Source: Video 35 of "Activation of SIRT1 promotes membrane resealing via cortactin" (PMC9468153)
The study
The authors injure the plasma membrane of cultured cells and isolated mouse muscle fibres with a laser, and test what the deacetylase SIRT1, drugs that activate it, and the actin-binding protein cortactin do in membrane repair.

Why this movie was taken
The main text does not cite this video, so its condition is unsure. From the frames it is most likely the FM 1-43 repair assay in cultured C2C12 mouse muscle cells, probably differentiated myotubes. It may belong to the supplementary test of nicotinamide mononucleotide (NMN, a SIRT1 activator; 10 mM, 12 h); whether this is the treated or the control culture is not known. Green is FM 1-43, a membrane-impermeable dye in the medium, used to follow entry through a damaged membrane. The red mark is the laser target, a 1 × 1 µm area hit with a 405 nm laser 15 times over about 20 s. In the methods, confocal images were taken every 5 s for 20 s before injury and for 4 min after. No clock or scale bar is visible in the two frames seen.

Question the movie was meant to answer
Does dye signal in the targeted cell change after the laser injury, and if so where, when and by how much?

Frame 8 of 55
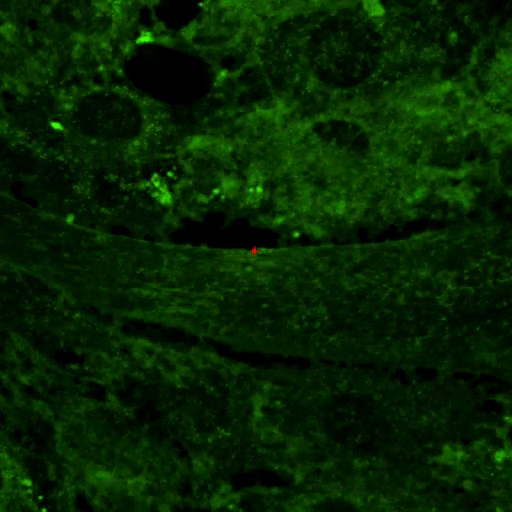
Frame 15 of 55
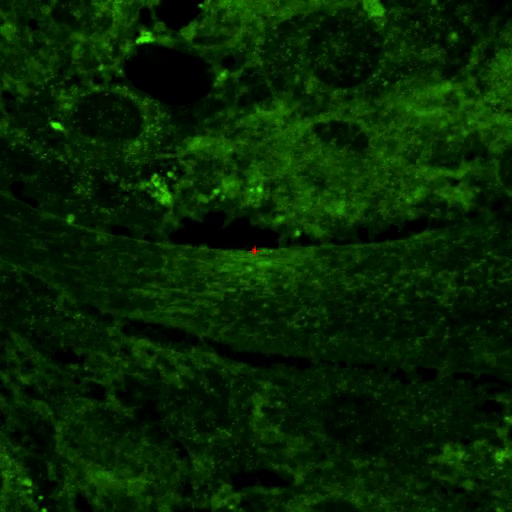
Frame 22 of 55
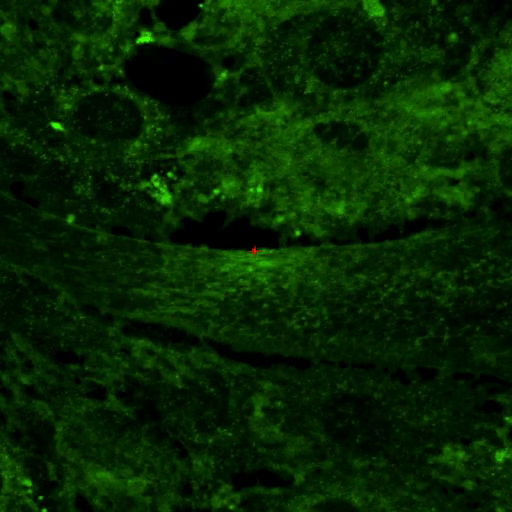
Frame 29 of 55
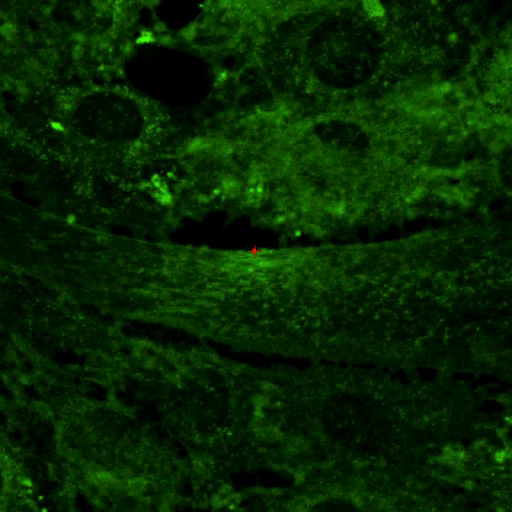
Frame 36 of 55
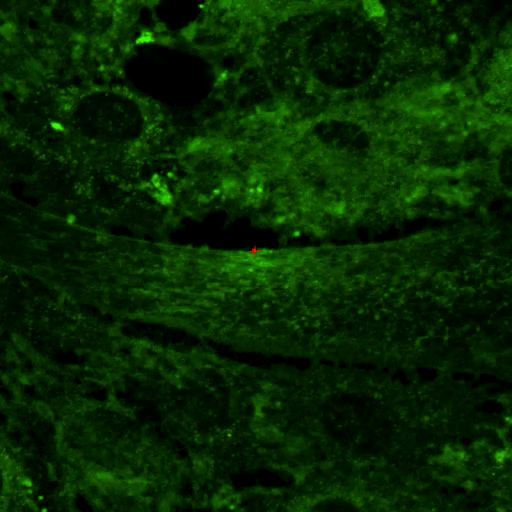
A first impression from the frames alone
The dye front, the level wound zone and the slowing total fit diffusion from a constant source, so tear narrowing need not be invoked. The half-lengths in the notes (about 0.33, 0.6, 1, 1.3, 1.4, 1.5 and 1.6 cell widths at frames 8, 15, 29, 36, 43, 50 and 55) lie close to a square-root law in frames since frame 5: scaling from frame 55 gives about 0.39, 0.72, 1.11, 1.26, 1.39, 1.52 and 1.6. The whole-cell gain (20, 24, 26, 30 and 31% at frames 29, 36, 43, 50 and 55) also grows roughly as the square root, within the neighbours' drift of about 5%. By diffusion theory, a boundary held at constant dye concentration gives this combination: a level source, a square-root front and a square-root total. A fixed amount of trapped dye would also give a square-root front, but its source would dim and its total would stay flat. The slowing uptake is therefore not by itself evidence that the tear narrows. This is an inference from coarse estimates of one cell in one plane. Saturable binding or exchange with other planes could imitate it.

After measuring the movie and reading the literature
Dye spread does not fit one constant source
In one laser-wounded muscle cell the faint outer edge of entering dye spreads as diffusion would, but the dye near the wound and the total do not follow a constant-source law, so this movie cannot tell whether the tear narrows.

The tests that would settle this, dye washout and z-stacks, do not exist for this movie, and the profile-collapse test that could be run went against the claim.

A laser opens a small hole in the edge of a cultured myotube and FM 1-43, a dye that lights up in membranes, enters. The first reader proposed that dye front, wound level and total uptake all fit diffusion from a constant source, so the slowing need not mean that the tear narrows. The field matches the PBS control in Fig. S2c. All profile results come from this one cell.

What is seen: dye appears at frame 6, spreads both ways along the cell, and raises whole-cell signal by 34.7%, or 27.6% after neighbour correction. The faint outer edge follows about the square root of time (exponent 0.50-0.54), and the profile tails collapse.

The rest fails. The near-wound level rises almost fourfold from frame 8 to 29, and the half-height width grows with exponent 0.20. Total uptake starts about linear or faster and bends to about 0.65; a square-root law from injury misses by up to 5 points. In the real flat outline a constant source predicts an exponent that rises from 0.61 to 0.77, the opposite trend. Its own slowing, about 1.2-fold, is less than the roughly 2.4-fold seen. After frame 15 the failure of collapse is small (1.54 against 1.33).

A slowly closing source fits a little better (RMS 2.36 against 2.62), but noise is 0.5 and no model is adequate. I did not test whether these fits can recover a known source. Sudden closure with mobile dye is unlikely, because near-wound signal stays at 98-100%; dye bound to membranes or exchange between planes would undo that argument. So falling inflow is favoured slightly, and its cause is untested.

Other cells speak against a general rule. Of three measured, the late total is near square root in one (Video 4, 0.57), and nearly stops in two (Video 3, 0.03; Video 36, 0.18). These totals are uncorrected, with focus or stage drift of up to 1.8 px and far-cell changes of -2.8 to +4%, so the stops may be partly drift.

The paper plots whole-cell uptake, including the slowing, and no diffusion analysis appeared in the passages read. A diffusion model of a closing wound exists for calcium (PMC7895973). What remains is a general caution, that slowing uptake does not by itself time closure; it is sound but ordinary, and the constant-source argument offered for it does not hold here.

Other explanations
1. Hole of constant size, with binding or exchange between planes bending the curve (0.2). For: only slightly worse in linear fits (2.62 against 2.36). Against: falling exponent. Nine saturable-binding settings were tried; their bound total has the same late rise as the linear case (0.56, 0.81, 1.0 at frames 29, 43, 55) and RMS is 3.5 or worse, 1.5 or worse with gains. The grid was coarse, so not excluded.
2. Strict 1D constant source with one square-root law, as proposed (0.03). For: tail collapse and outer edge near t^0.5. Against: near level, half-width and total.
3. Early resealing, dye held on membranes near the wound, later gain from redistribution or other planes (0.2). For: flat near rings, known membrane binding of FM dyes. Against: in-plane sum still grows without loss near the wound. Needs z-stacks.
4. Sudden resealing with freely mobile dye (0.02). Against: predicted near signal falls to 0.21, 0.33 or 0.50 of maximum by frame 55 (stops at 8, 20, 32); observed 0.98-1.0.
5. Drift, focus or general dye uptake shaping the last frames (0.1). For: neighbours rise 4.7-6.4% and the end plateau appears only after correction. Against: cannot make the wound-centred signal. The codec refresh at frames 30-31 shifts the cell mean by only 0.4 grey levels.

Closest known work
Nearest, PMC7895973 (opened at passages): laser-wounded MCF7 cells with a 2D diffusion model of a hole open until time tc; closure read from the calcium maximum (mean 5.5-6.8 s); says repair time has not been consistently defined. Same: diffusion through a wound into a flat cell, and separating closure from later signal. Differs: calcium with removal, not a membrane dye. Left as new: only an FM 1-43 profile test in one myotube, with a negative result for the constant-source law.
PMC5861730 (opened at passages): electroporation dye transport modelled with a decaying pore number (tau 50 s for calcein); transport is not purely diffusive. Differs: no single wound.
PMC6594621 (opened at passages): same assay and similar myoblasts and myotubes; uptake read as resealing.
PMC7432481 (abstract opening only): FM1-43 accumulation used for repair kinetics.

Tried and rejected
Square-root total with fixed and free start; single-curve collapse; sudden stops; saturable binding, 9 coarse settings. Inflow numbers printed as J in a check index sub-steps of the first 12.5 frames and are not used. Innermost-ring rise set aside because of edge drift. Videos 3 and 4 were sampled every tenth file; interpolated-looking duplicates were checked in Video 3 only. Six literature searches showed no FM-dye front analysis in muscle; a limited search.

Not run: synthetic recovery to show that these fits can tell constant from closing sources; error bars on model preference; alternative cell outlines.

